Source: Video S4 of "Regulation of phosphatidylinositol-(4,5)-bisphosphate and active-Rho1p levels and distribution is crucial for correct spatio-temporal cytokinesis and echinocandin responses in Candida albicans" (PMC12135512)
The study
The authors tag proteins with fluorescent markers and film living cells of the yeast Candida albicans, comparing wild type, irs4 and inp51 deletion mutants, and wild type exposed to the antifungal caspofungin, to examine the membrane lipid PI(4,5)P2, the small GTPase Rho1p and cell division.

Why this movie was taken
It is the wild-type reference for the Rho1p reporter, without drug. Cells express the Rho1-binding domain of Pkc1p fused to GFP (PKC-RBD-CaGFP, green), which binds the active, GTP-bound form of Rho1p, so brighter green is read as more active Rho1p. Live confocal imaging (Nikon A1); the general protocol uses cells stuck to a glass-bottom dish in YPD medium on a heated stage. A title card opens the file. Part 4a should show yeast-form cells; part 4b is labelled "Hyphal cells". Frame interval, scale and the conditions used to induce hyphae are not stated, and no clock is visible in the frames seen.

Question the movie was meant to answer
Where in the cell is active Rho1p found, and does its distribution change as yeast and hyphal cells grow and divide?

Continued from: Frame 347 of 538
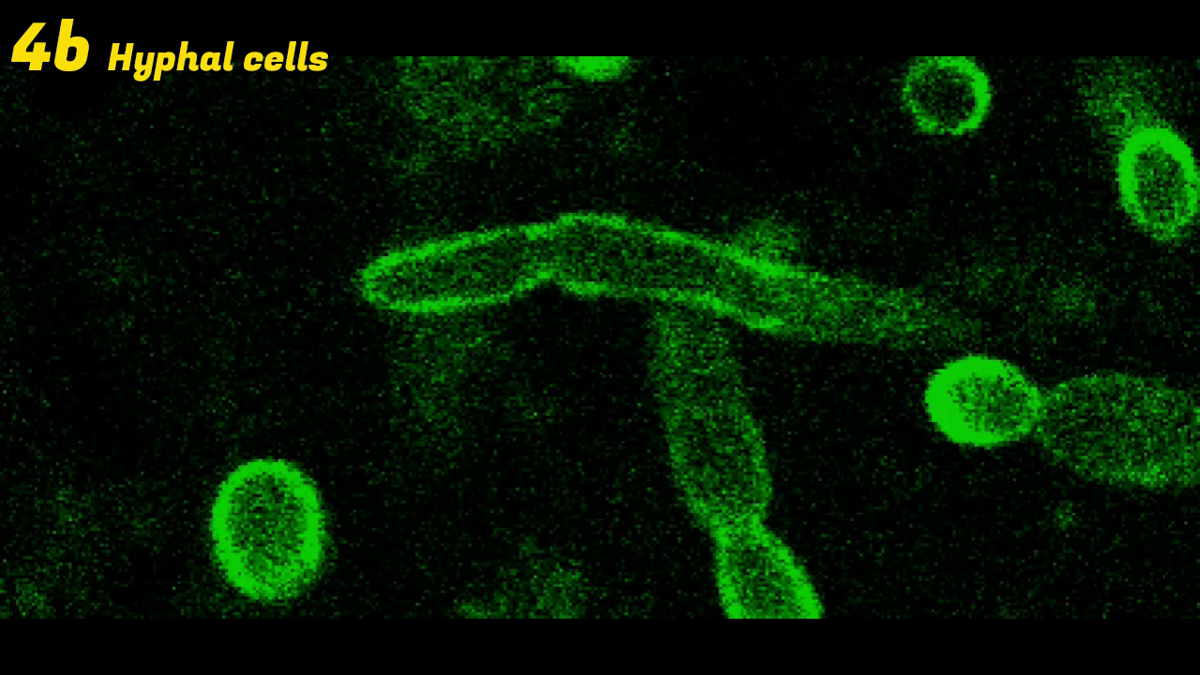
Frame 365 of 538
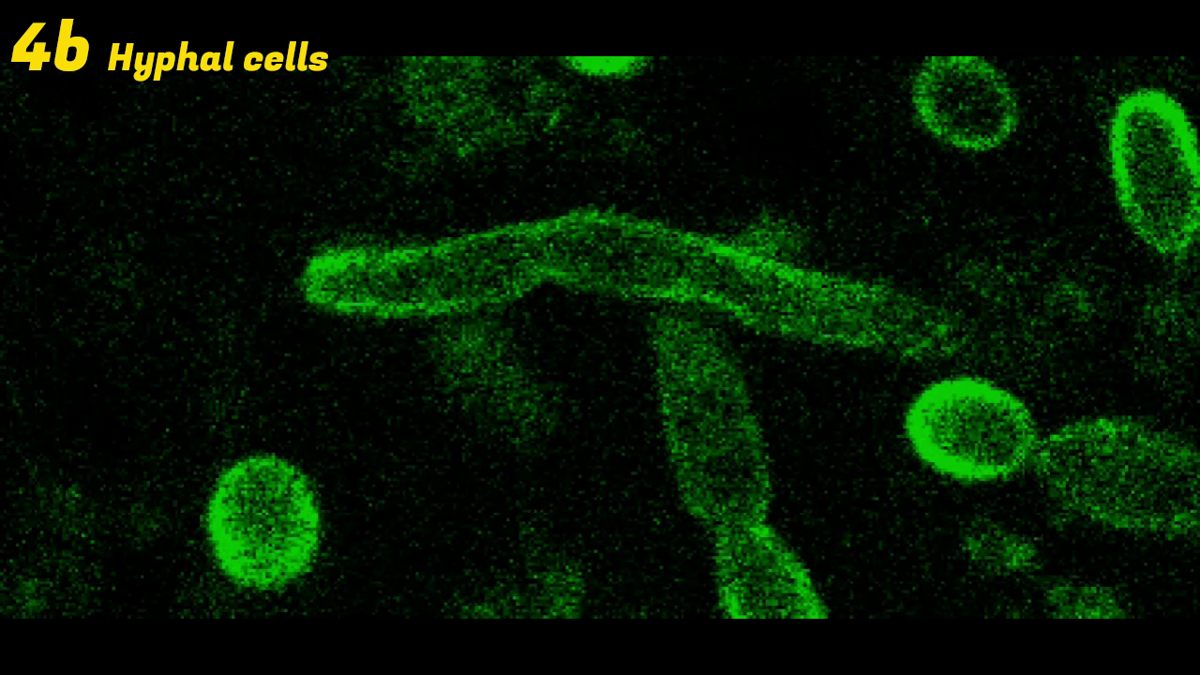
The filament's lobe keeps extending at a steady pace by adding surface at or near its tip, which advanced well beyond its earlier position while the constriction stayed put and the width held. Sustained narrow elongation looks more like a hyphal or pseudohyphal compartment than a rounding bud. Active Rho1p stayed fairly even along the lobe for most of this growth, then the end looked thicker and brighter than the dimming flanks. That may be renewed apical activation, but it appears only at the end and the filament is tilting through focus, so it is provisional. The constriction still shows no band.

The right-hand bud is enlarging while its probe crescent spreads along the sides, though the rim facing the neck remains thinner. Rho1p activation is therefore probably broadening but still biased distally. The upper-right bud has elongated markedly, with its strongest rim at the end away from where its mother sank out of focus, the same distal bias. The solitary lower-left cell remains unbudded, and its filled-in look probably reflects focus.

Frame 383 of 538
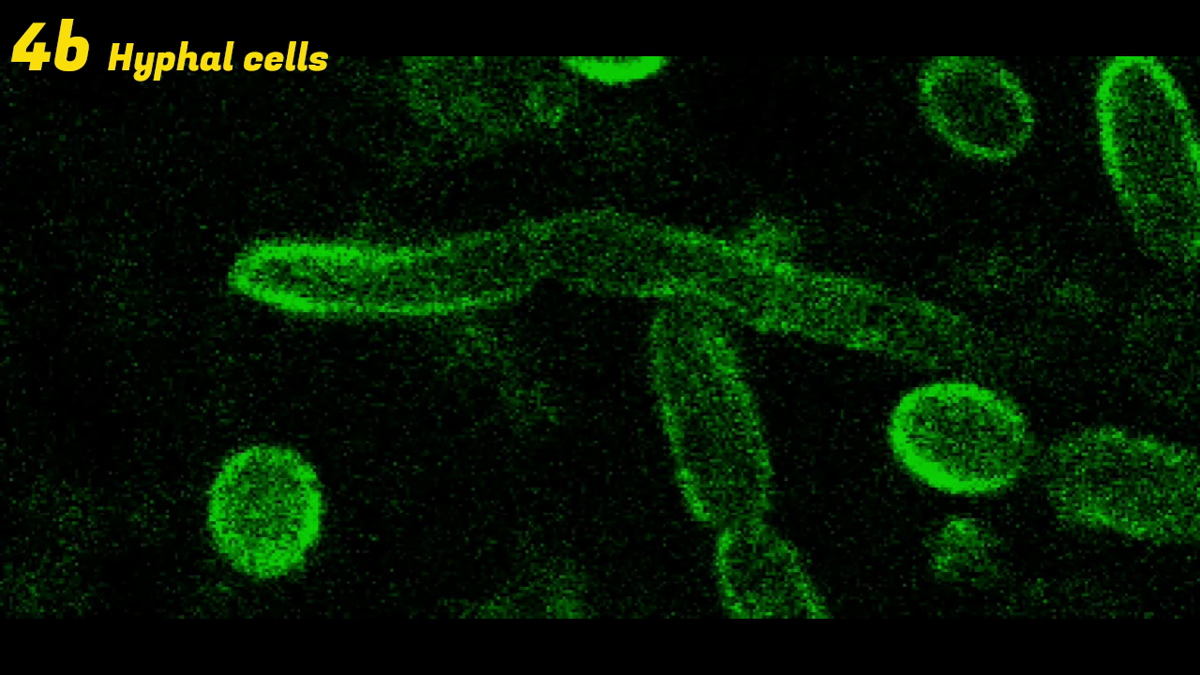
The filament is still elongating by adding surface at or near its tip, which advances about a quarter of the filament's width per recorded image while the constriction with its parent stays in place and the width holds. The enrichment at the end that I raised provisionally has lasted and lengthened. It first covered roughly the last half filament-width, and the probe now lines the tip and the flanks behind it for about one and a half widths, weakening toward the constriction. Rho1p activators are probably delivered with secretion near the tip, and the activated membrane is left behind as the tip moves on, with activity declining as it ages. Tilt through focus could deepen that gradient. The constriction shows no band, so there is still no sign of septation.

The right-hand bud has enlarged again as its crescent thins into a more even rim, still strongest on the side away from the mother, consistent with a gradual shift to broader growth. Its mother blurs, so the apparent gap between them is not evidence of separation. The solitary lower-left cell remains unbudded.

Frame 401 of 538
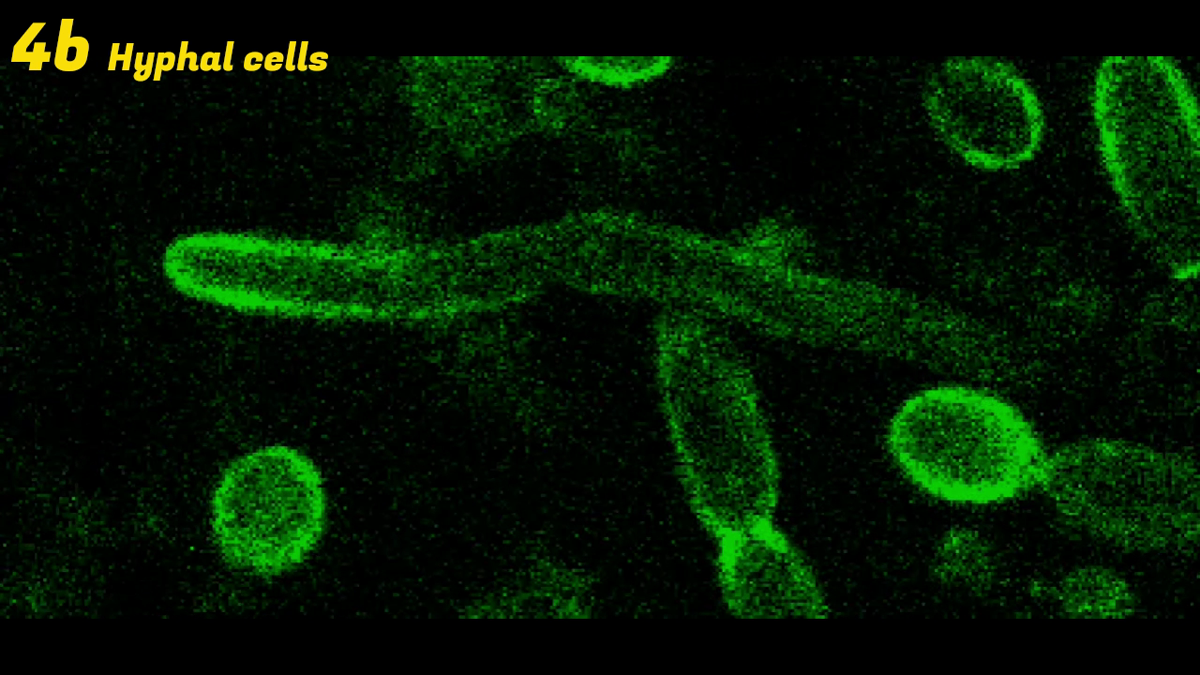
The budded cells are starting to move active Rho1p to their necks, while the filament keeps growing at its tip. The lower cell and its daughter give the clearest case: their constriction was already in view without a band, then probe gathered brightly on both sides of it at the end of this interval, while the mother's flanks changed little. As in the yeast pairs earlier, this probably marks preparation for cytokinesis, with Rho1p supporting the actomyosin ring and then septum synthesis. The right-hand bud has also strengthened its neck-facing rim, reversing its distal bias, and a bright spot appears at the base of the upper-right bud. Those two necks may partly have come into focus, and the band is too new to judge whether it lasts.

The filament's probe-rich zone has travelled forward with the advancing tip while membrane farther back stayed weak. This supports continual Rho1p activation near the tip with decline behind it. The solitary cell remains unbudded.

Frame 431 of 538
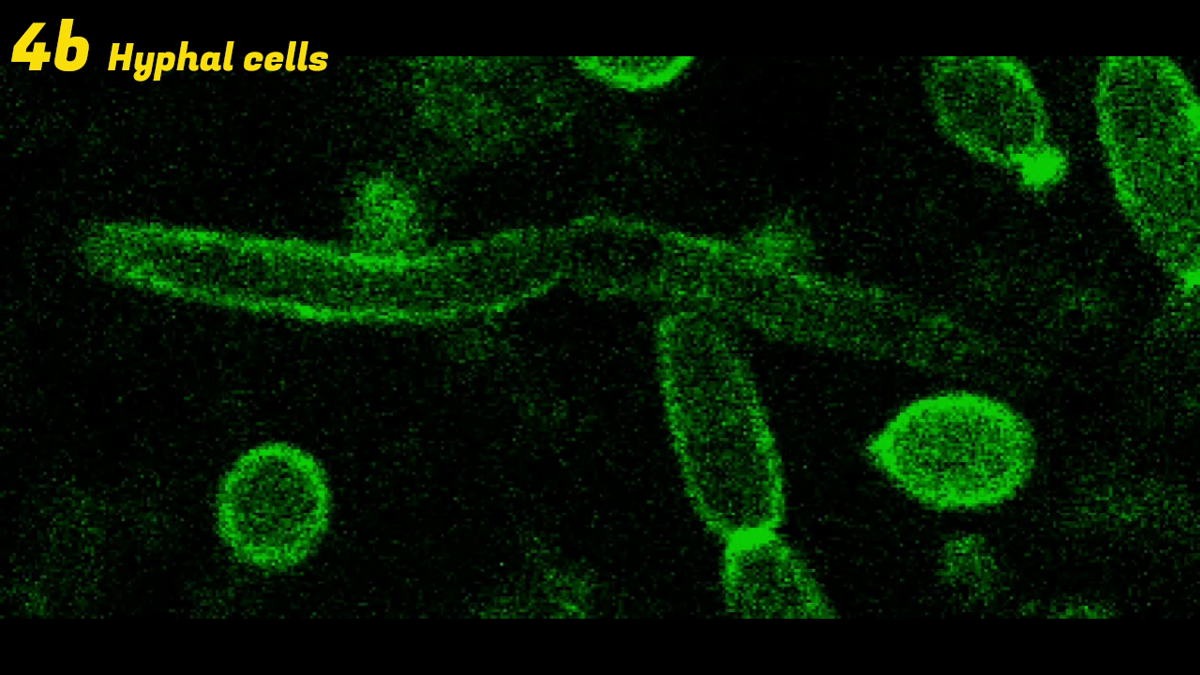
The cells are now in two opposite phases: some pairs are committing to division while other cells start new buds, and active Rho1p marks both. At the lower neck, the paired signals on either side joined into a continuous bar and then a compact bright band that persisted through the interval. The long bud at the edge of the view likewise keeps a bright spot at its base, where a dim cell, its mother, comes faintly into view. Both strengthen the cytokinesis reading; contraction of the actomyosin ring and septum formation are probably under way, though neither is labelled.

The oval cell at the upper right, unbudded until now, gathered probe at one pole late in the interval, and a bright knob then pushed out there. The right-hand daughter likewise formed a pointed, probe-rich tip at the pole opposite its birth neck, probably a new bud. Its neck signal has gone, but its mother blurred away, so separation remains unproven.

The filament keeps lengthening but has slowed by roughly a third, and the probe at its leading end has dimmed. Apical Rho1p activation and delivery may be winding down, although the tip is probably also leaving focus. No band yet crosses its constriction. The fuzzy lump on its side comes and goes, so I cannot call it a branch.

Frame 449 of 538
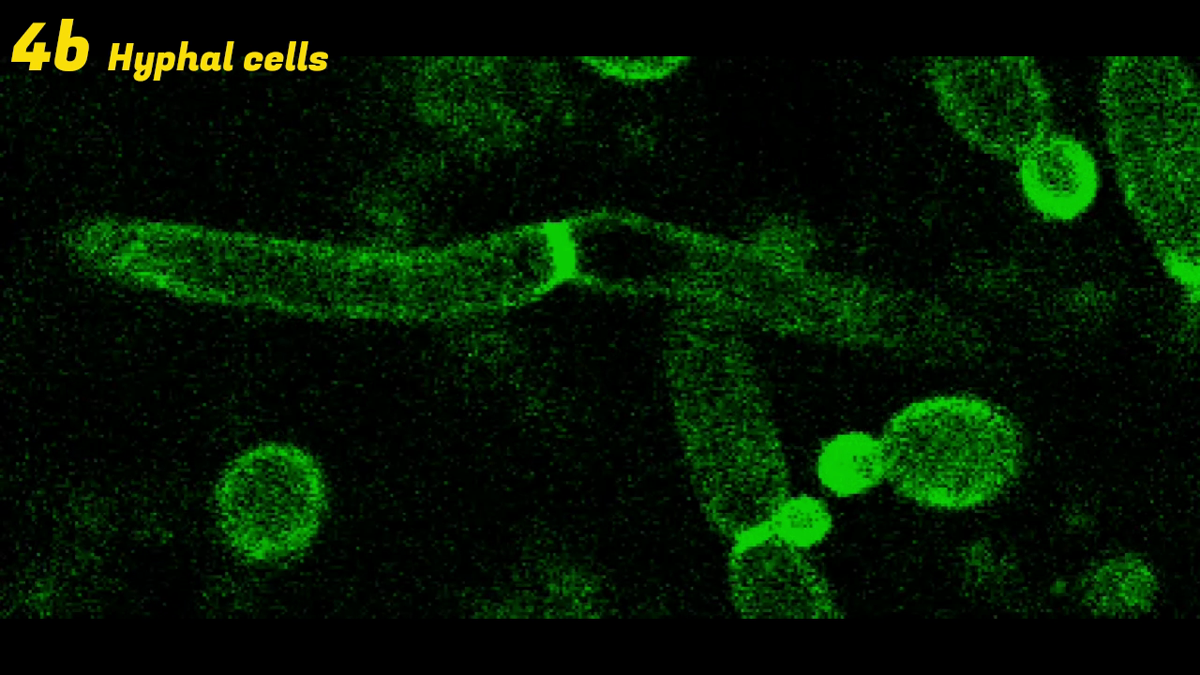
The filament has now joined the dividing cells, redeploying active Rho1p from its growing compartment to the constriction with its parent. Probe first thickened on both flanks of that constriction, then closed into a bright bar across it while the compartment's sides dimmed, the same order as at the lower neck. Rho1p is probably supporting actomyosin ring assembly and then septum synthesis. The tip advanced only slightly, continuing a slowdown that began before any bar appeared, so the loss of tip growth preceded the bar. A bar at a constricted junction favours a pseudohyphal compartment: pseudohyphae are constricted at the bud neck and at later septa, whereas hyphae lack that constriction and form their septin ring within the daughter (PMC7161696).

Three buds are growing. The right-hand daughter's point has become a round bud, confirming my reading; it was dim at first, then filled with probe as its mother's rim faded, so strong enrichment does not always come first. The new upper-right bud has enlarged into a thick rim around a dimmer centre. At the lower neck a new bud emerged right beside the still-bright band, so budding began before separation, though which cell bears it is unclear.

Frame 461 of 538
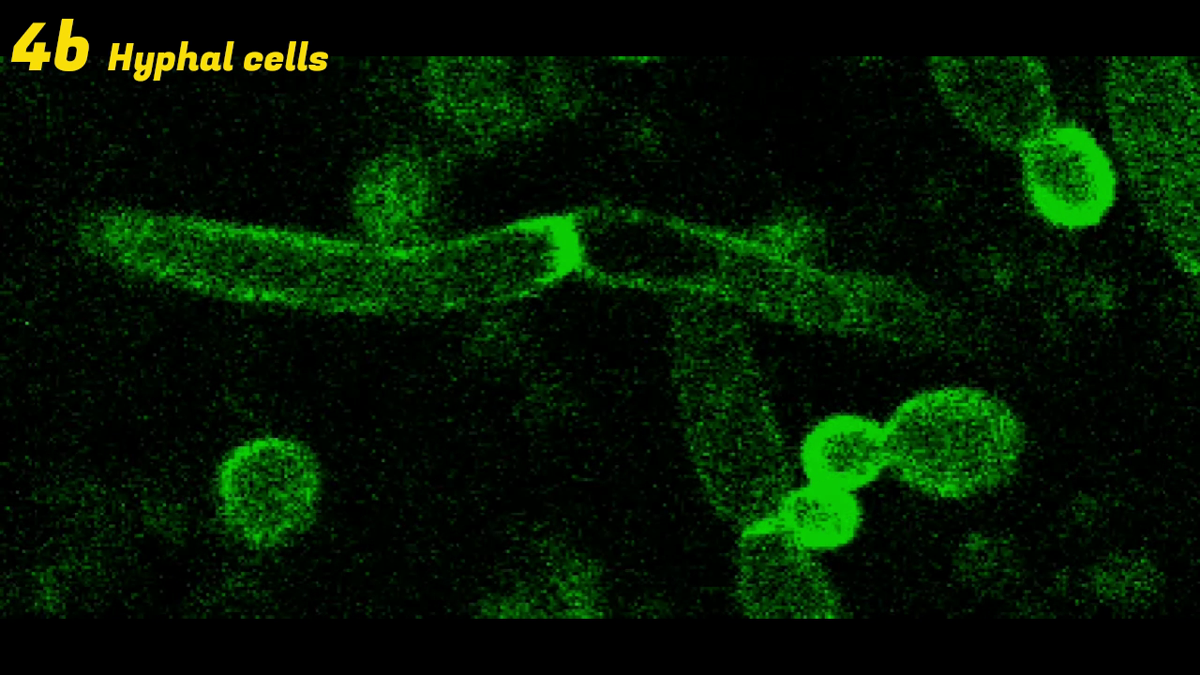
The new buds are expanding quickly, and active Rho1p is again resolving from a near-solid signal into a cortical rim. The right-hand bud and the bud beside the lower neck have both enlarged until they touch, each with a dimmer centre. They arise from different cells, so this contact is probably crowding and not fusion. The upper-right bud also grew, with its thickest rim away from its mother, consistent with continued distal Rho1p activation and wall delivery.

At the lower neck, the band has thinned to a short streak as the adjacent bud grew. Rho1p activity is probably declining there once the septum is made, as in the yeast pairs, though separation is not visible. The filament's band persists while its tip shows no clear advance. Elongation has therefore paused during cytokinesis, but because it slowed before the band formed, the band is unlikely to be the only cause; the tip is also out of focus.

The lump beside the filament is now rounder, but it could still be a neighbouring cell entering focus. The solitary cell remains unbudded.

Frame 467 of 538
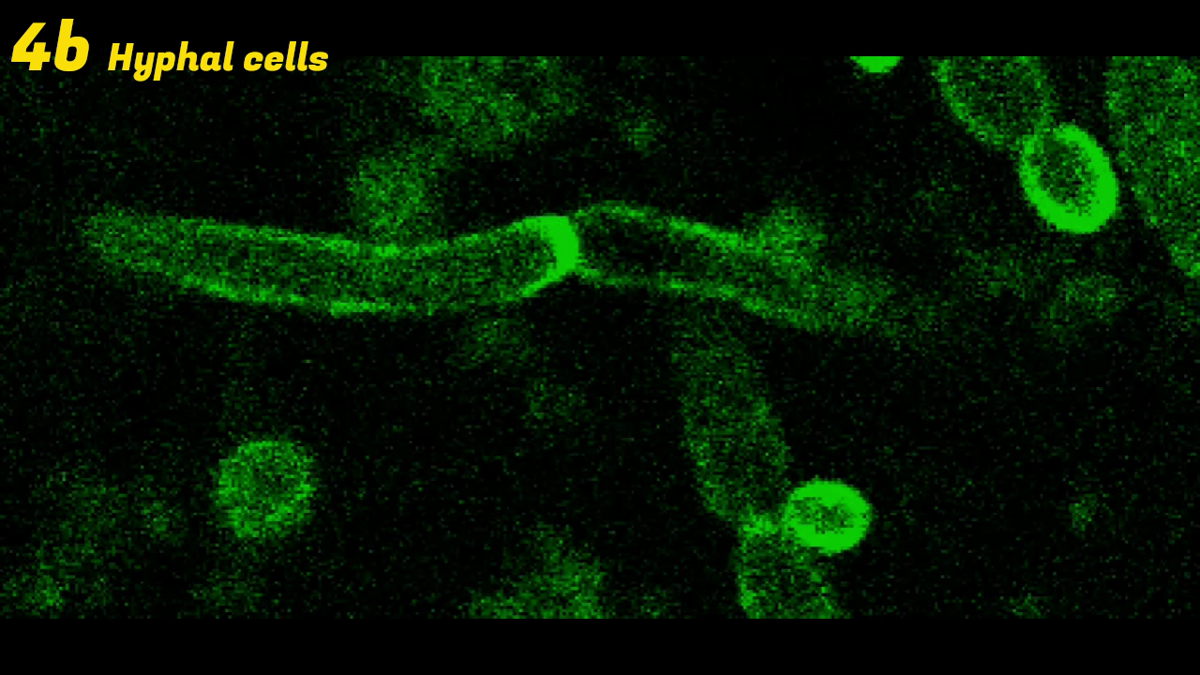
The right-hand mother and its bud have left the view together, apparently detached and carried away, since both vanished abruptly while their neighbours stayed sharp. The bud beside the lower neck stayed behind, intact. That supports my reading that the two buds were only crowded against each other and had not fused, so the loss is mechanical and says nothing about active Rho1p.

The remaining buds are still growing: the lower one has enlarged and its centre has cleared inside a thick rim, and the upper-right bud has expanded slightly, so Rho1p probably remains active over their new membrane. The lower neck keeps only a faint trace of probe, consistent with activity declining after septum formation.

The filament's bar remains strong and curves into a cap, with probe running a short way along the flanks of the younger compartment. Rho1p is probably still active at that compartment's division end, although a small focus shift could thicken the signal. The junction is not clearly more bent, and the compartments have not separated.

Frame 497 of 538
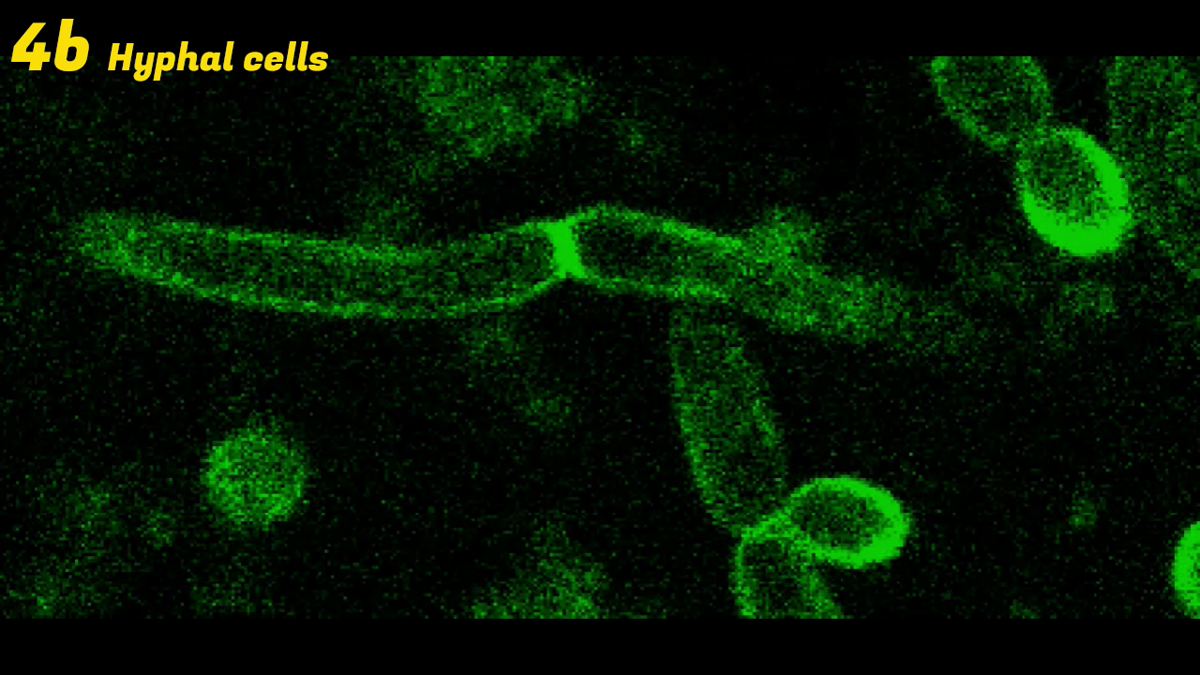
The two young buds are growing mainly from their far ends, with active Rho1p concentrated there. The lower bud lengthened steadily from nearly round to oval, while the upper-right bud's fairly even rim became a thick crescent away from its mother and stayed that way. Local Rho1p activation is probably directing wall synthesis and secretion to these distal membranes, as in the earlier buds. The lower bud tapers to the corner where the two cells at the old neck meet, so which of them is its mother remains unresolved. That neck's bright band has not returned.

The filament is still dividing: its curved cap narrowed into a compact, straight bar that both compartments share, and their outlines still meet there. Rho1p probably remains active along the new septum, while the tip shows no clear advance, though out of focus.

The lump beside the filament briefly sharpened into a round outline, then disappeared without disturbing it, so it was probably a neighbouring cell and not a branch.

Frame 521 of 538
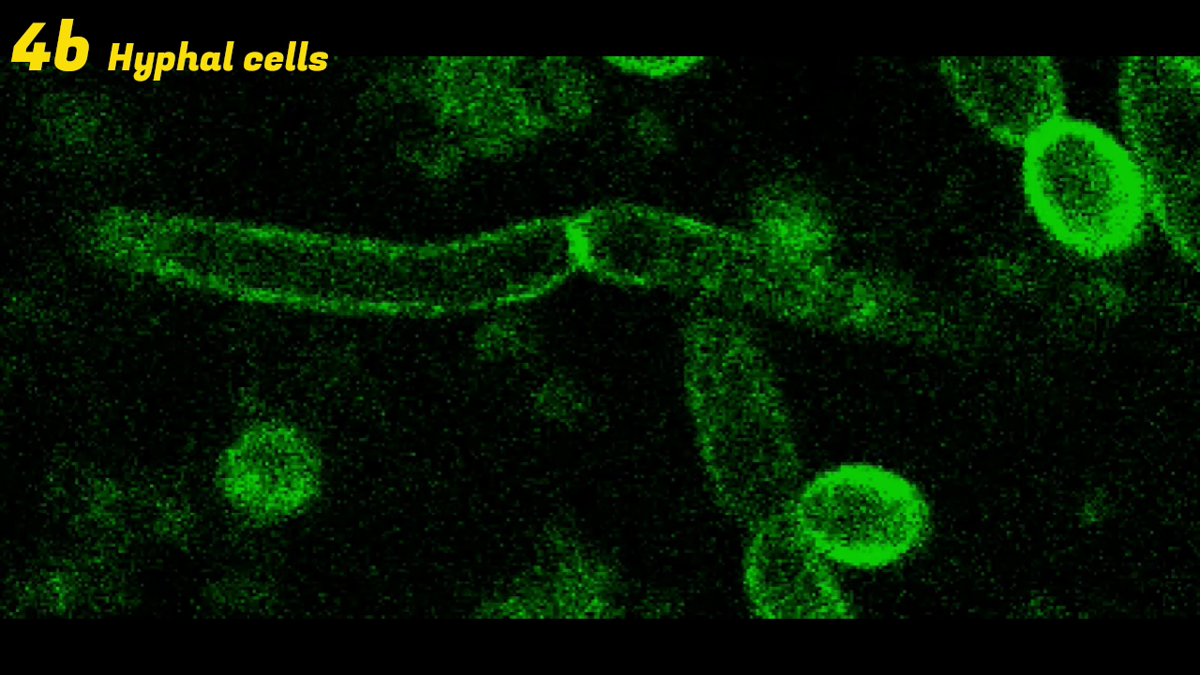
The two young buds are broadening their active Rho1p from a distal crescent toward the whole cortex as they enlarge slightly. In the upper-right bud the neck-facing membrane, thin before, now carries a strong rim. The lower bud has widened, and its rim is similarly even. This resembles the apical-to-isotropic shift in the earlier buds: Rho1p activators and secretion probably now reach more of the surface. The upper bud's change is clearest only at the end and fluctuated on the way, so focus may contribute. Their mothers keep weak rims, and neither neck shows a band, so division has probably not begun.

The filament's bar persisted for most of the interval, then became thinner and dimmer, while the long compartment's flanks stayed sharp. Rho1p activity may be starting to decline after septum formation, but one late dimming cannot establish that. The compartments remain joined, and the out-of-focus tip shows no clear advance relative to the junction, so elongation has not visibly resumed. The solitary cell remains unbudded.

